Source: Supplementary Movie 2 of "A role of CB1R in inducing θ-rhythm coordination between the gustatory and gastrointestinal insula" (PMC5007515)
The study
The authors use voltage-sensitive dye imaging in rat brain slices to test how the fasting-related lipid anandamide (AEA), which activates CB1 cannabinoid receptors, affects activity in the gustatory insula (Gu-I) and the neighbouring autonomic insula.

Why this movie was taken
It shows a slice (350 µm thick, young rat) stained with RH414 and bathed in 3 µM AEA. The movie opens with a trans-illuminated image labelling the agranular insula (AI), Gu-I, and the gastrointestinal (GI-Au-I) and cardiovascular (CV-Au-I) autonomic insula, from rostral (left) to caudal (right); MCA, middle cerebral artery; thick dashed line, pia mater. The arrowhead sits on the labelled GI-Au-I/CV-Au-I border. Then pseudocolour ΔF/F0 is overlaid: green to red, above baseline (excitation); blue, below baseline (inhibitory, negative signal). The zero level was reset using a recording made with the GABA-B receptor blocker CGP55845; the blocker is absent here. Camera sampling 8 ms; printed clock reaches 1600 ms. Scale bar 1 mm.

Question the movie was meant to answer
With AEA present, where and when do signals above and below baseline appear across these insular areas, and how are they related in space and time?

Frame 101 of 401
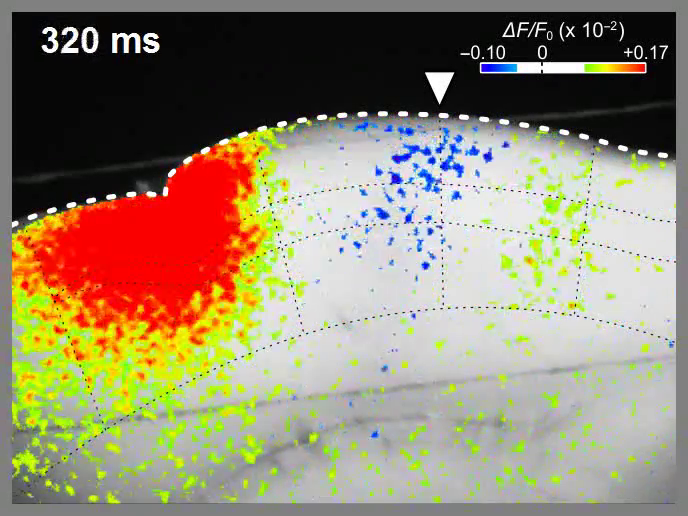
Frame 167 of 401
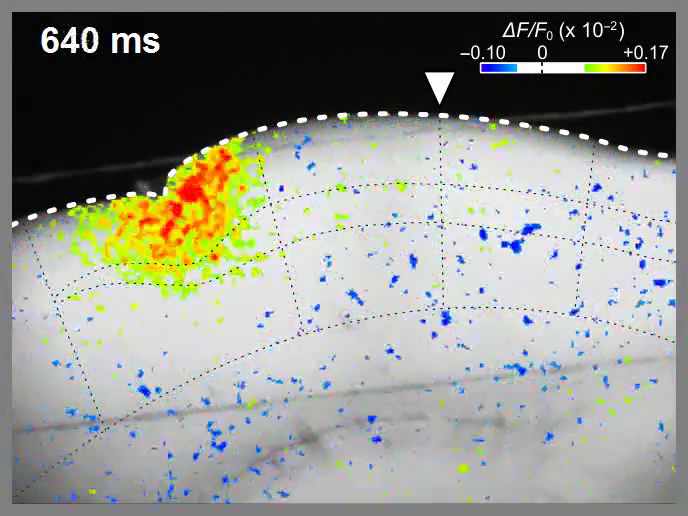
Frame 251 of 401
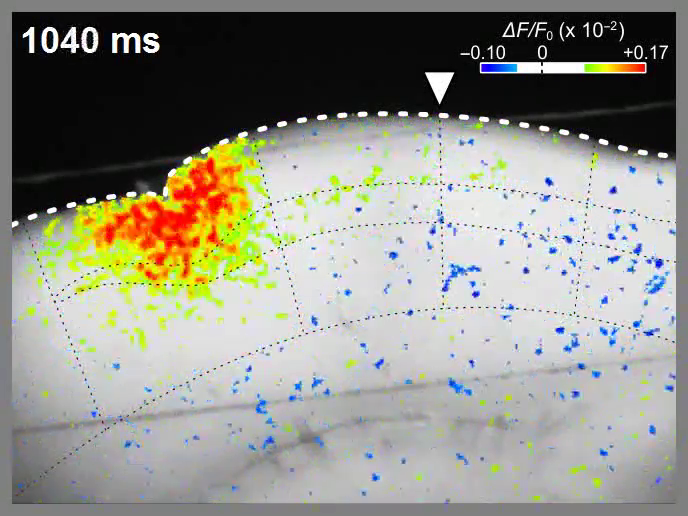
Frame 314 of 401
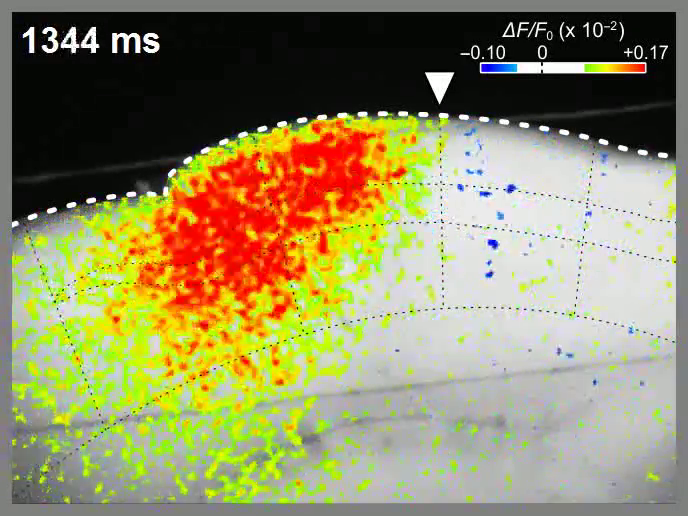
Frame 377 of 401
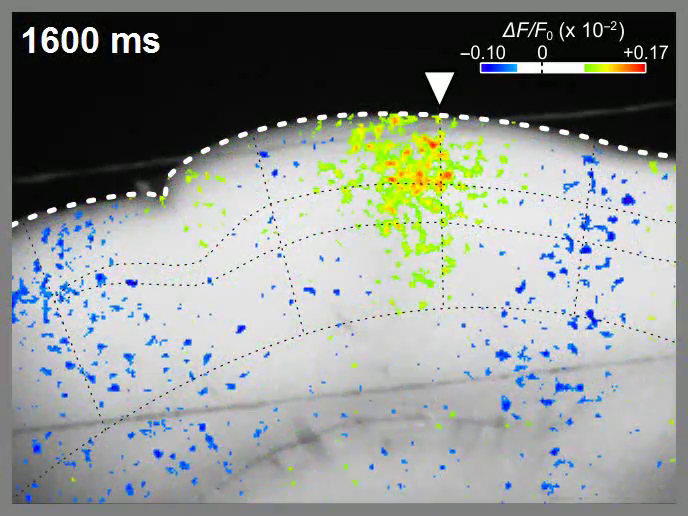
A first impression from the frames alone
The below-baseline front may continue beyond GI-Au-I as a weak, slow wave through CV-Au-I, so the caudal CV-Au-I 'antiphase' could be the end of a full wavelength. Seen: the trough is in rostral GI-Au-I at 1072 ms, just beyond the border at 1128 ms and in caudal CV-Au-I at 1184 ms. In the next cycle it is in GI-Au-I at 1280 ms, in rostral CV-Au-I at 1336-1344 ms and in caudal CV-Au-I at 1384 ms; 1488, 1544 and 1592 ms repeat this. Sparse positive pixels give a similar hint: superficial at the border at 824 ms, in superficial CV-Au-I at 872 ms, and through the layers of CV-Au-I at 920 ms. Inference: caudal CV-Au-I may look in phase with Gu-I because it carries the attenuated wave of the previous cycle, rather than sharing a drive with Gu-I or being inhibited by GI-Au-I. This competes with the notes' reading of a near-silent zone with abrupt phase reversal, which was clearest in deep layers. A slow superficial wave and a standing deep signal could coexist.

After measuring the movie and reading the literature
Two overlapping rhythms mimic one slow brain wave
In one brain slice, a 5-per-second signal seems to creep slowly past the border where the wave was said to stop, but the data fit better with the fading end of that wave overlapping a second, weak rhythm beyond the border.

The authors describe a 5 Hz anandamide-driven wave that starts in gustatory insula (Gu-I), runs through gastrointestinal insula (GI-Au-I) and stops before cardiovascular insula (CV-Au-I). The first reader suggested that the trough carries on slowly, making caudal CV-Au-I the end of a full wavelength.

The decisive tests, a cut between GI-Au-I and CV-Au-I and raw signals from more slices, cannot be done here. The test I could add went against a single slow wave.

What is seen: in the upper layers the lag rises gradually, from 98 ms just past the border to 197 ms 0.6 mm further on. It advances in 8/8 cycles of Movie 1, 7/8 (positive pixels) and 8/8 (blue pixels) of Movie 2, and 8/8 of Movie 3, well above shuffled data at 10 of 10 position tests. That is one slice and two recordings, since Movies 1 and 2 share data. So the reader's trough path is there.

Its meaning is different. Superficial amplitude falls about fourfold and then regrows about threefold in caudal CV-Au-I, which an attenuating wave should not do. Caudal CV-Au-I beats through the layers nearly in phase with Gu-I. Two overlapping sources with fixed phases fail, but two sources each with a modest caudal phase slope reproduce the gradual rotation better than adding a third, bridging component, in both recordings. The fit is imperfect under AEA and needs the GI-Au-I tail to slow to about half its earlier speed, so a mild slowing at the border survives.

Results against a tidier story: deep layers rotate the opposite way under AEA (7/8 cycles in Movie 1, 5-6/8 in Movie 2) but mostly forward with CGP (6/8), so there is no general laminar rule. The phase winding found in both recordings does not prove a wave. The caudal phase also extends below cortex, so an optical contribution is open; its apparent fall with CGP is not matched by the paper's ROI6 power. A second slice in Fig 3 shows no clear bridge.

The paper shows pieces without analysing them: a caudal patch in Fig 1c, short slanted tails in Fig 1d, weak ROI6 power. Phase plots and Fig S5 stop at ROI5. Fig 4 shows that GI-Au-I, once cut from Gu-I, keeps its own rhythm, so separate regional rhythms are plausible, though CV-Au-I was not tested. What drives the caudal rhythm is untested. Wave-versus-coupled-source questions at area borders are known.

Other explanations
(1) One attenuated slow wave; caudal CV carries the previous cycle. For: smooth superficial 98->197 ms path, 8/8 cycles in Movies 1 and 3. Against: threefold amplitude regrowth; slowing confined to the amplitude minimum; deep profile opposite in AEA. ~10%.
(2) A distinct weak superficial bridge (slowed front or delayed local response) on top of two sources. For: mixtures of border and caudal time courses fail superficially at x490-520 (R2 0-0.52, AEA); fixed-phase threshold simulation jumps within 10-20 px. Against: sloped two-source model fits better without it. ~15%.
(3) Optical contribution (scatter, reflection, shared signal) to the caudal spot. For: same phase continues below cortex; an all-depth strip at the image edge has yet another phase, ~50-65 ms; flip/rotation search did not exclude it (0.79-0.89 for all). Against: caudal colour-coded amplitude falls 3-5-fold with CGP while Gu-I does not. But that proxy is thresholded, and the paper's ROI6 5 Hz power hardly changes with CGP (0.020 -> 0.017, n=5), so this counter-evidence is weak. ~15%.
(4) Baseline reset makes the trough path. Against: same lags in uncorrected Movie 1. <5%.

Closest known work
Nearest for the data: PMC5007515 (source, opened): same slice, wave and caudal patch; left as new is only the phase/amplitude description of CV-Au-I in one slice.
Nearest for the idea: PMC3405032 (opened passages): oscillations cross the cat 18/17 border with phase gradients and weakly coupled oscillators are discussed as an alternative. Same wave-versus-coupled-sources question; differs in area, method, and no amplitude null in the passages read.
PMC9200407 (opened passages): human insula theta travelling waves, ~0.7 m/s; same structure, very different speed and scale.
PMC4717328 (opened passages): human fMRI summarising the TRPV1 slice work; no CV phase.
PMC6621365 (attempted, not in open collection): per the source, TRPV1 oscillation covers the whole Au-I, so CV-Au-I can be recruited; its phase unchecked.
PMC6378919 (abstract only): mouse slice dye imaging of spread across the PC/EC border.
Xu et al 2007 seen only as a citation, untested.

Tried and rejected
My first reading, a required third superficial component, is withdrawn: sloped two-source fits beat it in both recordings superficially; in CGP deep layers the third-component model fits better (22.3/23 vs 34.5/24), reported against me. The laminar opposite rotation is withdrawn as a general claim (fails in Movie 3). Winding -1 in both recordings is not evidence of a wave: two sources with unequal phases can produce it. Baseline-reset artefact rejected. Ghost-image search inconclusive. Thresholded two-template fit replaced by the probit version; Movie 3 probit template weights were unphysical and not used. A first run of the new fit returned no output and was rerun in lighter form. Cycle-to-cycle causality not attempted: 8 very regular cycles are too few.

